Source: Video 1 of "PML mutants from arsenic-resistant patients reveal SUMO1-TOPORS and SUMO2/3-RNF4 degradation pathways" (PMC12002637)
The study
The authors work on PML, a protein that gathers in nuclear structures called PML nuclear bodies and is the target of arsenic in the treatment of acute promyelocytic leukemia. They put YFP-tagged normal PML, or versions carrying mutations from patients with arsenic-resistant disease, into human U2OS cells lacking their own PML, and film the cells with or without 1 μM arsenic.

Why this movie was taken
It is the untreated condition for cells carrying normal (wild-type) YFP-PML-V, for comparison with arsenic-treated cells and with the mutants. No arsenic is added. Green is YFP fluorescence, marking PML; no other structure is labelled. It is a single field of live cells at 37°C. Each frame is a maximum projection of 5 deconvolved planes, 2 µm apart. The caption gives 15-min intervals over 15 h; the file has fewer frames than that implies, and no clock is printed, so exact frame times are unsure. Scale bar 5 µm.

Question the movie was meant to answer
What do the number, size and brightness of the YFP-PML bodies do over time in untreated cells?

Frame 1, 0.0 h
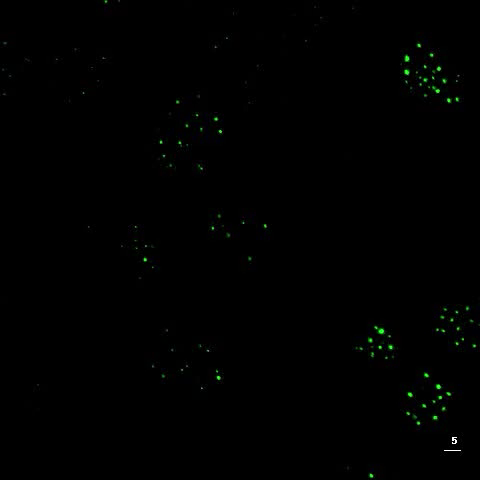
Each cluster of YFP-PML spots marks one U2OS nucleus, otherwise unlabelled, in which PML has gathered into nuclear bodies. From other work, PML assembles through its RING, B-box and coiled-coil motif into a hollow shell and becomes SUMO-modified; SUMO and SUMO-binding motifs then help recruit partners such as SP100 and DAXX. The isoform used here, PML-V, exchanges most slowly, with a residence time of about 16 min, and is thought to act as scaffold [PMC2854101]. It is also the isoform arsenic degrades most readily [PMC3889398], through more SUMOylation, ubiquitin added by RNF4 and the proteasome. With no arsenic, the film asks how stable the bodies are under ordinary exchange, movement and fusion.

At the start the bodies are already formed. The well-expressing nuclei hold roughly a dozen to two dozen, from barely resolved points to about 1–2 µm, and very little YFP shows between them, so most detectable PML is in bodies. The largest, in one of the lower nuclei, has a slightly dimmer centre, which would fit a shell, though near the resolution limit. Other nuclei carry only faint, small bodies, probably through unequal expression, although depth would also dim them. Each nucleus is therefore best compared with itself.

The clock is uncertain: the film holds only 24 distinct, evenly spaced images, so at the captioned 15-min interval it would span nearer 6 h than 15 h. Hours here are label times.

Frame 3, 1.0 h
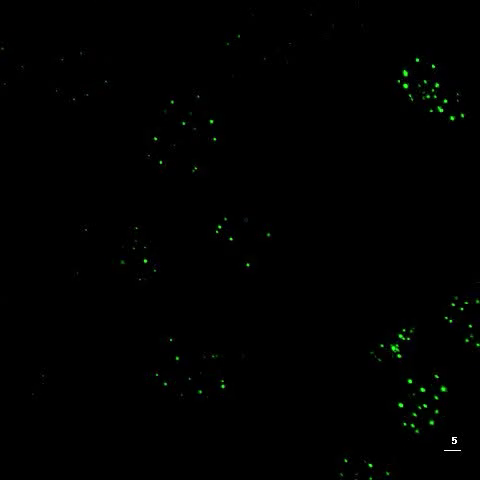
Over this first hour PML holds its bodies in nearly every nucleus, without general loss or dispersal. The upper-right nucleus shows this best: it shifts as a whole, yet its bright pair at one edge and its central crowd of small bodies keep their arrangement. Large bodies are probably confined by the surrounding chromatin, so much of their displacement is the cell crawling or the nucleus turning. The nucleus at the bottom border has moved further into view, so its extra bodies are not new assembly. Faint bodies brighten or fade in several nuclei, which depth changes could explain as well as PML exchange.

The exception is the small nucleus that held the ring-like body. Its bodies have regrouped into a tight central clump, with one set to either side, and the ring is no longer distinct. Fusion, nuclear folding or rotation, or entry into mitosis, when PML bodies are known to cluster, could each do this; without a DNA marker I can't choose.

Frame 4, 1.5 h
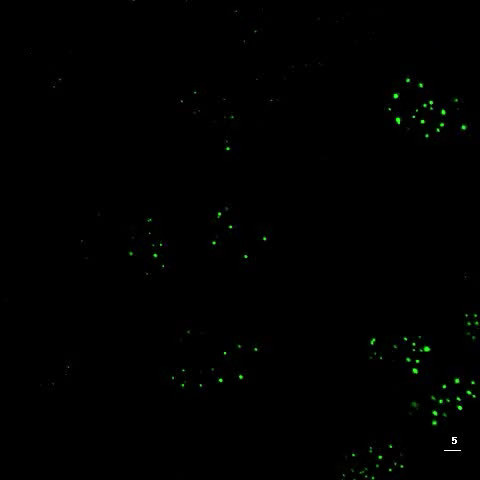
Untreated PML keeps its bodies, but the nuclei carrying them move and reshape a good deal. The small lower-right nucleus that had drawn its bodies into a clump has opened out again, with separate bodies spread across a larger area. The clump was therefore at least partly bodies lying close together or overlapping in projection, which makes complete fusion unlikely and favours transient folding or rotation. Division into unequal-looking groups is not excluded. Its brightest body could be a fusion product or several unresolved ones.

In the upper-right nucleus the large bodies persist while the central crowd loosens, and what looks like the same edge pair sits farther apart, so their spacing is less fixed than I suggested. Fewer small bodies are visible there, through merging, exchange or depth.

The upper-middle nucleus changes most: about a dozen bodies become one bright one with a few faint ones. Its neighbours have not faded, so the whole field has not shifted in focus. That leaves a depth change in this nucleus alone, early gathering of its bodies as in mitosis, or real loss, and one interval can't separate them.

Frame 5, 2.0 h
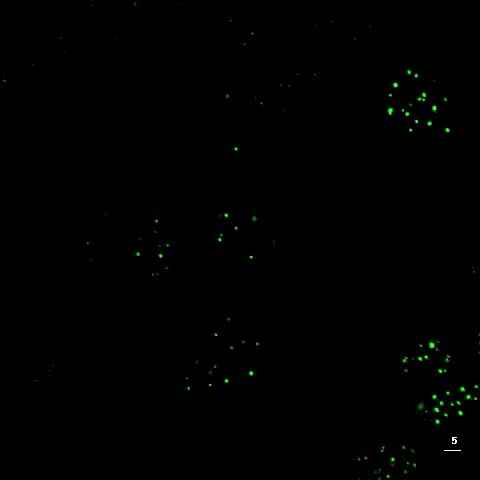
Untreated PML keeps its bodies through this interval, and most of the change comes from nuclei moving and deforming around them. In the upper-right nucleus nearly every large body can be matched to its earlier self, but the whole pattern is narrower, as expected if the nucleus contracted sideways or tilted. The larger lower-right nucleus likewise keeps its pattern with only slight turning.

The small lower-right nucleus has drawn its outlying group back in with the rest, so division into two unequal groups now looks unlikely. It has one dominant body where there were two large ones; the other probably moved, dimmed or changed depth, and I can't show fusion.

In the central nucleus one body fades to a blur while another blurred one appears, and the remaining bodies hold steady. That fits focus change better than breakdown and new assembly. The upper-middle nucleus keeps its single bright body. The right-border nucleus has mostly left the field, which is not PML loss.

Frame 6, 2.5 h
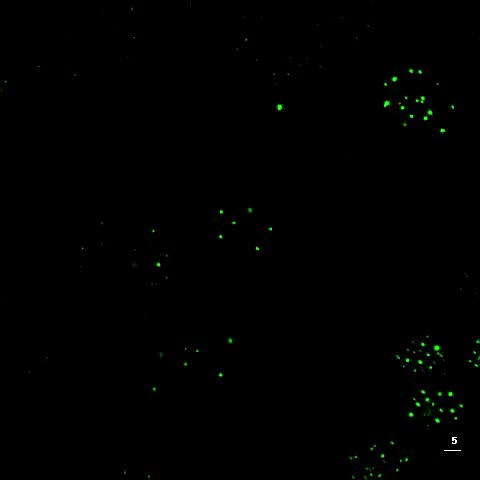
Untreated PML still keeps its bodies overall, and several apparent losses reverse. In the central nucleus, the blurred body at the right edge sharpens while the other main bodies hold their arrangement, which supports the focus explanation. Its close left-hand pair now reads as one, through fusion or overlap. The right-border nucleus returns with bright bodies.

The upper-middle body now lies some 18 µm from its last position. If it is the same one, it holds more than twice the signal of any body this nucleus showed before, so it is more than an old body coming back into focus. PML has probably gathered there, as it does in mitosis, though nothing here marks chromosomes. Much of the nucleus's former signal remains unseen.

The small lower-right nucleus keeps its dominant body and shows more small ones around it, through turning, unfolding or new assembly. Its neighbour rearranges, probably rotating, with a similar number of bodies.

The lower-middle nucleus, by contrast, shifts left and shows about half as many bodies, and the left-middle one also dims. Depth probably contributes, but fusion or real loss remains possible until they recover or don't.

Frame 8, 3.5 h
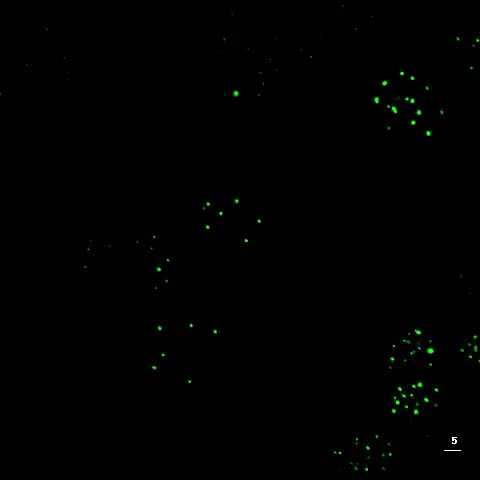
Untreated PML maintains its bodies through this hour, and one of the two doubtful nuclei recovers. In the left-middle nucleus, several bodies that were faint or missing are distinct again beside the persistent bright one, so its dimming was not lasting loss and probably reflected depth. The lower-middle nucleus is less settled: its six bodies are sharp but rearranged, and their earlier number has not returned.

The central nucleus travels with its six-body pattern almost intact, as expected if chromatin confines the bodies. A faint companion now lies beside its upper-left body, which weakens the case for fusion there. The upper-right nucleus also keeps most of its pattern, but one inner body is elongated, perhaps two touching or fusing.

The small lower-right nucleus keeps its dominant body while the others rearrange, and its neighbour draws its bodies closer together. The lone upper-middle body, if the same one, moves another 13 µm or so and remains bright, which argues against degradation. Another nucleus entering at the upper-right border adds bodies by migration, not assembly.

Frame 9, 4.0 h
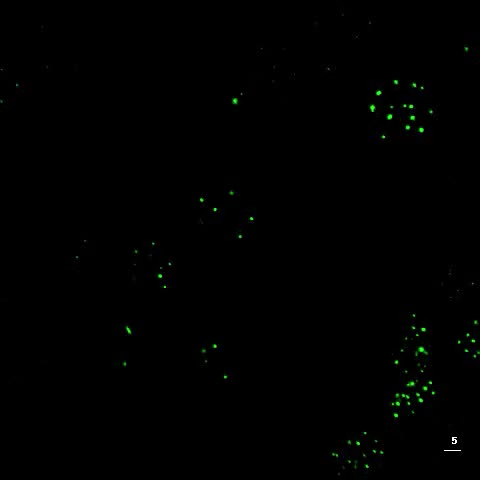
The lower-middle nucleus now looks as if it may be dividing. Its six bodies have separated into a left pair and a right group of four, whose centres lie about 25 µm apart, too wide for ordinary rearrangement within one nucleus. In mitosis PML bodies are known to become fewer, coarser and more mobile [PMC6721746], and they may be shared unequally, so mitotic entry may explain the fall in number that I put down mainly to depth or loss. The streaked left body is brighter than any body this nucleus showed an image earlier, as expected if bodies are joining, though it could also be moving during acquisition. Chromosomes are unlabelled, so daughter nuclei re-forming bodies would be the test.

Elsewhere PML holds. The upper-right nucleus keeps about fourteen bodies, and its elongated inner one is now compact, through fusion or reorientation. The central nucleus loses all but a trace of one lower-left body, perhaps through depth. The small lower-right nucleus narrows against its neighbour but keeps its dominant body, and the left-middle recovery persists.

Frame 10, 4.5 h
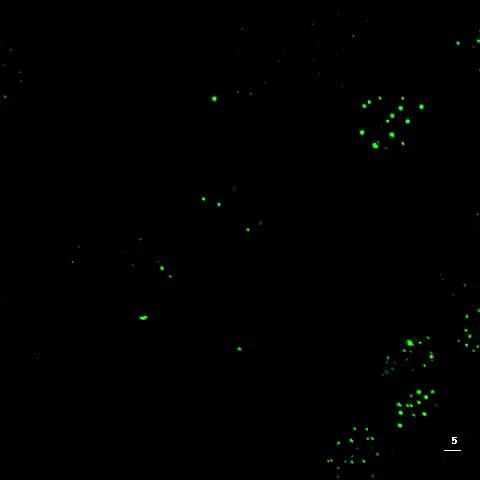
The possibly dividing lower-middle cell now fits mitosis better. Its six scattered bodies are reduced to two sites nearly 30 µm apart, an elongated or double body on the left and a single one on the right. In other cells, mitotic PML loses much of its SUMO and partners, and untethered bodies collide and aggregate [PMC6721746], so clustering within two separating daughters is plausible. The left body gains signal, but the cell's summed signal falls by about 40%, so depth or some loss must also contribute. Two neighbouring cells remain possible, and daughter nuclei regaining bodies would still be the test.

In the upper-right nucleus, PML stays in a largely preserved pattern that has probably turned counterclockwise by about 60°, so whole-nucleus rotation explains much of the displacement. The lobed edge body could be two touching.

The central nucleus blurs two bodies, probably through depth. The left-middle nucleus dims again, so its recovery did not last; fluctuating depth remains likeliest. The small lower-right nucleus pulls apart from its neighbour and spreads, keeping its dominant body. I see no general PML loss.

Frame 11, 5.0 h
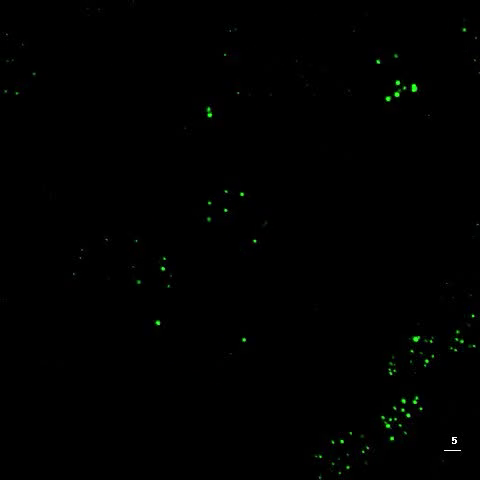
The upper-right nucleus abruptly reorganizes its PML: about fourteen bodies become seven or eight, several of them larger and brighter, including an elongated edge body about 2.5 µm long that looks like two or more joined. Rotation cannot explain this, and depth alone would not enlarge the survivors. Coalescence is therefore likely, and mitotic entry, with bodies released from chromatin, is the leading guess. Some may also have left the imaged depth. Fewer bodies here need not mean PML destruction.

The lower-middle sites stay about 26 µm apart. The left body is now compact, consistent with fusion or reorientation, but neither site has regained a set of bodies, so division remains unproven.

In the central nucleus, one blurred body sharpens and the missing lower-left one returns, supporting depth over breakdown; the left-middle nucleus brightens again too. The lone upper-middle body resolves into two touching ones, by splitting or the end of overlap. The lower-right nuclei keep their bodies.

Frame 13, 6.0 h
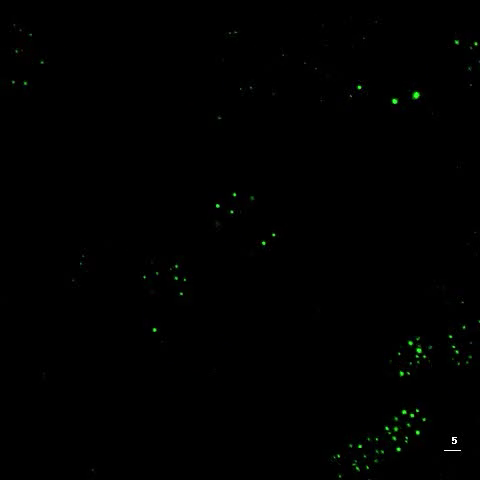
PML in the upper-right cell is now seen as two large bodies, about 2 µm or a little less and roughly 6–7 µm apart, where seven or eight stood before. A smaller bright body about 10 µm further left may belong to the same cell. The lobed edge body has probably rounded into the larger of the two. This step is not mainly coalescence: the cell's summed PML signal falls by about 40% and its largest body does not gain, so several bodies have probably left the imaged depth, though some loss can't be excluded. Large, mobile bodies still fit mitosis, but no daughter nuclei are evident.

The lower-middle pair loses its right-hand body while the left persists, so neither site has rebuilt a set of bodies and division there remains unproven. The bright upper-middle pair is also gone, leaving only a faint spot nearby; depth, dispersal or real loss could explain both disappearances.

Elsewhere PML is maintained. The left-middle nucleus again shows more distinct bodies, and the central one loses and regains blurred bodies, consistent with depth. The small lower-right nucleus draws its outlying group closer, and the two nuclei below it meet with their many bodies intact.

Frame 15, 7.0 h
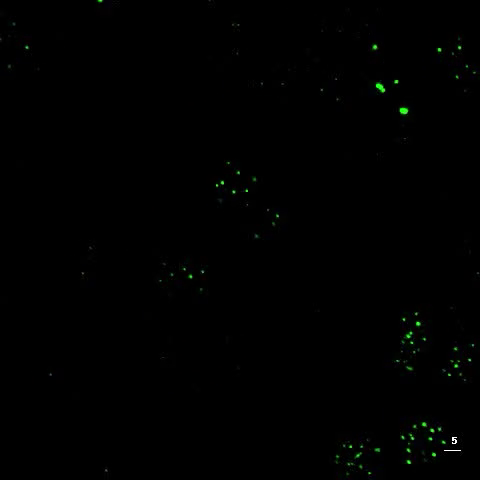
PML in the upper-right cell is still very mobile and now sits in two groups, which strengthens the case for mitosis. Three bodies first lay on one side and two on the other, with the nearest large ones about 14 µm apart. By the end, the lower pair is probably one broad body about 2.5 µm long, and two upper bodies touch, as expected if untethered bodies collide and aggregate. The largest are about 10 µm apart, and no daughter nucleus has rebuilt a set of bodies. The cell's summed PML signal is back to what it was at 5.0 h, so most of what was missing at 6.0 h had been outside the imaged depth, not destroyed.

The left lower-middle body fades and then disappears, through depth, dispersal or loss. The central group shows more small bodies, perhaps by refocusing or new assembly, and its spread might include two nuclei. The small lower-right nucleus narrows, and its former dominant body no longer stands out. The two nuclei below it separate with many bodies each, so untreated PML shows no general loss.

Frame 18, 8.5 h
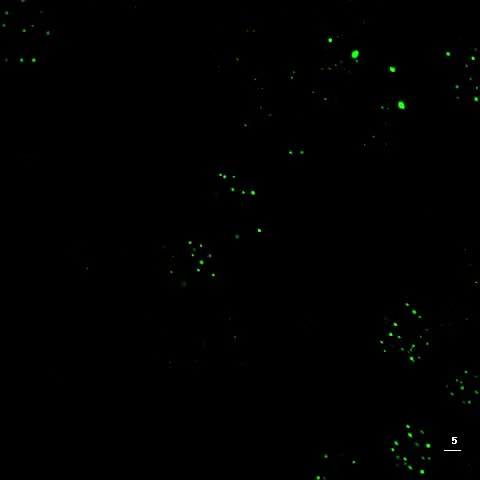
The upper-right cell now looks like two daughters in late division. Its PML forms two pairs, each with one dominant body, and the dominant bodies have moved steadily apart, from about 10 to 14 to 20 µm. The touching pair became one compact body early on, consistent with fusion or tight aggregation, and the cell's summed signal stays level. Faint small spots now lie beside each pair. In other cells, daughter nuclei assemble new PML bodies while mitotic aggregates linger in the cytoplasm [PMC6721746], which would fit. However, similar faint spots were there before and nuclei are unlabelled, so re-formation is only tentative.

The bottom-border nucleus drops abruptly from about a dozen bodies to four or five, several in a clump only 3–4 µm across, and its signal roughly halves while most of its area is still in view. Leaving the field cannot explain that step; gathering as in mitosis fits, perhaps with depth. It then slips to the border.

The small lower-right nucleus widens and shows close to twenty mostly small bodies, and the left-middle nucleus draws eight sharp bodies closer together. A body appears right of the central group, then reads as two, by splitting or refocusing. A nucleus at the top-left border brightens to about eight bodies, through migration or depth. The lowest nucleus keeps about fifteen, so there is no general PML loss.

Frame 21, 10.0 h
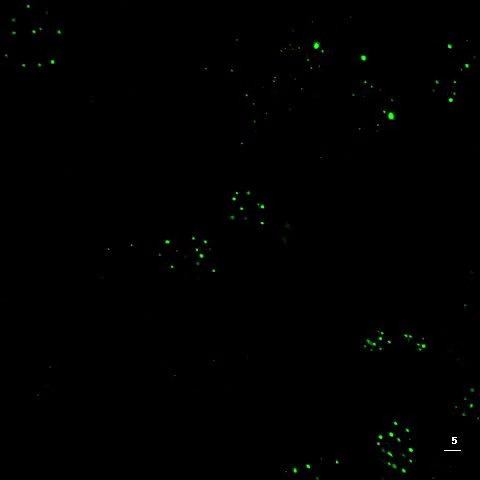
The upper-right cell now fits two daughter nuclei rebuilding PML bodies. Its dominant bodies have moved from about 20 to 30 µm apart, and many faint small bodies have spread over a roughly nucleus-sized area beside each one. The large bodies are probably the mitotic aggregates, left in the cytoplasm or at the nuclear edge. One smaller companion disappeared early, through depth, fusion or loss; the other persists. My tentative re-formation is stronger, though still without a nuclear marker.

The small lower-right nucleus changes abruptly in the last half hour: a scattered set becomes two compact groups about 12 µm apart, each with several bodies. Chromosome segregation would explain this, but the nucleus has clumped and reopened before, so folding remains possible. If it is dividing, PML has not first coalesced into a few large bodies.

The central nucleus regroups its bodies, while two outlying ones blur, probably through depth. The nucleus below keeps about sixteen, so PML shows no general loss.

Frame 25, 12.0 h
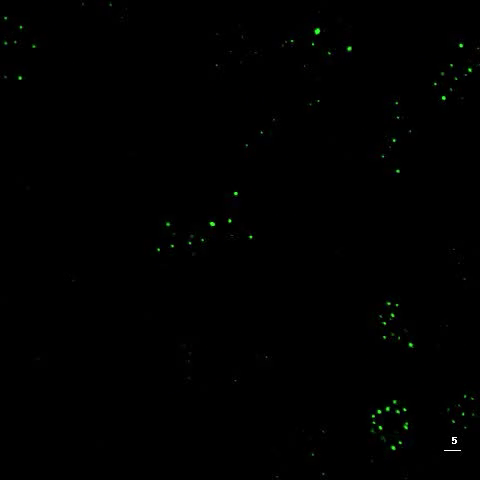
The two presumed daughters now differ in how far they have dispersed their mitotic PML. In the lower one, the dominant body is already much smaller at 11.0 h and ends like its neighbours, while several faint bodies brighten. In other cells, such aggregates disassemble during G1, without needing the proteasome, and their PML can return to the nucleus [PMC6721746]. That fits here, but the brightened bodies account for only a small part of the signal the aggregate lost, so the rest is diffuse, out of depth or gone. The upper daughter keeps its dominant aggregate at almost unchanged brightness.

The small lower-right nucleus did not divide: its two groups rejoin over the next images, then rearrange as about a dozen bodies, so my segregation reading now looks wrong and folding likelier.

The central nucleus stretches toward its left neighbour, and its roughly ten bodies become about four bright ones, one elongated. Coalescence, possibly at mitotic entry, is a guess; depth could contribute.

In the lowest well-filled nucleus, about fifteen bodies persist around an empty centre, perhaps a nucleolus that excludes PML. Its summed signal has not changed, so untreated PML still shows no general loss.

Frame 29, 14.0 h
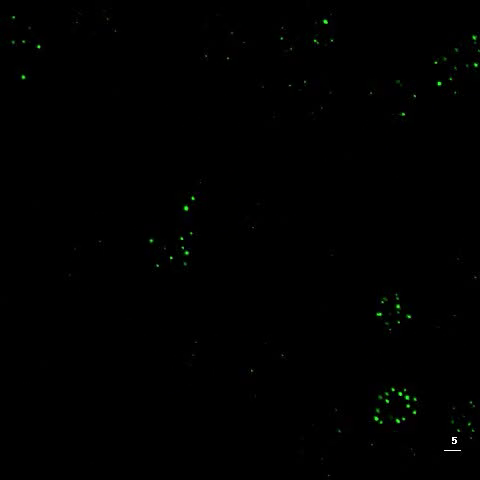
Untreated PML again survives large swings within single nuclei. The small lower-right nucleus falls to about six visible bodies at 12.5 h, then regains a dozen by 13.5 h and keeps them. Its lower neighbour holds about fifteen throughout, so this was not a shift of the whole field's focus; folding or local depth change fits better than destruction and new assembly. That neighbour still keeps its centre clear of PML, as a nucleolus would.

The central cell's few bright bodies do not coalesce further. They string out over nearly 30 µm by 13.5 h, then the outer ones disappear, leaving two near the left nucleus. Unequal sharing in mitosis would fit, but so would depth change or loss, and no daughter has rebuilt bodies.

The upper presumed daughter now starts to lose its mitotic aggregate too: this body is still the brightest there but gives up nearly half its signal between 12.5 and 14.0 h, while its smaller companions persist. That resembles the lower daughter's earlier dispersal, only later, though depth could add to it. The lower daughter moves back toward its sister, probably as the cells respread, but shows fewer bodies.

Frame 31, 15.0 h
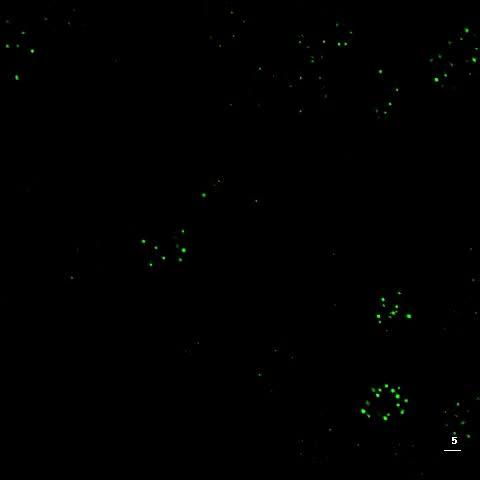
Untreated PML ends the film still in discrete bodies. The lowest well-filled nucleus shows this best: it slides about 3 µm and turns about 10°, yet all of its fifteen or so bodies can be matched one to one around the cleared centre, and its summed signal is close to where it started. That supports confinement by chromatin, with the nucleus moving as a unit. Its smaller neighbour also keeps about a dozen bodies, but the inner ones rearrange, so it is more deformable or turning.

The upper presumed daughter has now lost its mitotic aggregate: about a dozen bodies remain and its brightest has half the signal the aggregate had an image earlier. Both daughters therefore end with only small bodies. The lower one shows about five or six, several sharper, so part of its thinning was depth or turning. Of the central cell's two bright bodies, one dimmer one remains; fusion, depth or loss could explain that, and its division stays unproven.

The field as a whole ends with about two-thirds of its starting PML signal. The lowest nucleus has not faded, so uniform bleaching or turnover is an unlikely cause; the deficit lies in cells that gathered, divided, changed depth or left. The baseline is thus fluctuation within nuclei without a shared decline, which arsenic-driven loss should exceed.

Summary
YFP-PML gathers into nuclear bodies, which other work describes as SUMO-rich shells; PML-V exchanges most slowly of the isoforms [PMC2854101]. At 0 h well-expressing U2OS nuclei hold roughly a dozen to two dozen bodies each, with little YFP between them. Through the film the nuclei crawl, turn and deform. Bodies often keep their arrangement, probably because chromatin confines them, while faint ones come and go, partly with depth.

The upper-right cell changes most. Its roughly fourteen bodies at 4.0 h become seven or eight, some enlarged, by 5.0 h. From 7.0 to 10.0 h two dominant bodies move from about 10 to 30 µm apart, and small bodies appear beside each. The lower dominant body disperses by 12.0 h and the upper one between 12.5 and 15.0 h, leaving only small bodies. Division with mitotic gathering and rebuilding fits best, but DNA is unlabelled. The upper-middle, lower-middle and bottom-border nuclei also drop abruptly to a few bodies; division there stays unproven. The lower-right nuclei still hold about twelve and fifteen bodies at 15.0 h.

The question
Untreated wild-type PML keeps discrete bodies to the end, without a shared decline across nuclei. The lowest nucleus keeps about fifteen bodies and close to its starting signal. Total signal in the field nevertheless ends about a third lower, because several cells gathered, divided, changed depth or left. Size and brightness change strongly mainly in presumed dividing cells: small bodies at 0 and 2.5 h, fewer and larger at 5.0 h, dominant ones at 8.5 h, small again by 15.0 h.

In the companion films, wild-type PML in arsenic falls to about 16% of its starting signal by the same number of images, against 66% here, and untreated A216T PML ends near 90%. Each is one field, so these are rough comparisons.

The movie answers the question partly. Persistence is clear, but exact trends are not, because nuclei leave, depth sampling is coarse and the brightest bodies are clipped. Times are also uncertain: only 24 images are distinct, so at the captioned 15-min interval the film would span nearly 6 h, which also suits the pace of the division and the nuclear movement.

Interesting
First, the presumed mitotic bodies may store PML that daughters later reuse, as reported for other cells [PMC6721746]. The two aggregates shrink at different times (10.0 to 12.0 h and 12.5 to 15.0 h), but small bodies regain only a little of the lost signal. Division is likely; reuse is a guess, with diffusion, depth or loss as alternatives. Photoconverting PML in the large bodies, with DNA and nuclear-envelope markers, would show where it goes.

Second, the lowest well-filled nucleus keeps its bodies around a clear centre from about 12.0 h to the end. A nucleolus or other compartment may exclude PML. The ring is clear, its cause only moderately likely; a nucleolar marker and full z-stacks would test it.

Third, nuclei differ greatly in PML content, from faint specks to many bright bodies. Unequal expression is probable, though depth contributes. If body size and number follow PML dose, arsenic responses could vary between cells too. Measuring total YFP per nucleus in three dimensions, then adding arsenic to the same cells, would test this.

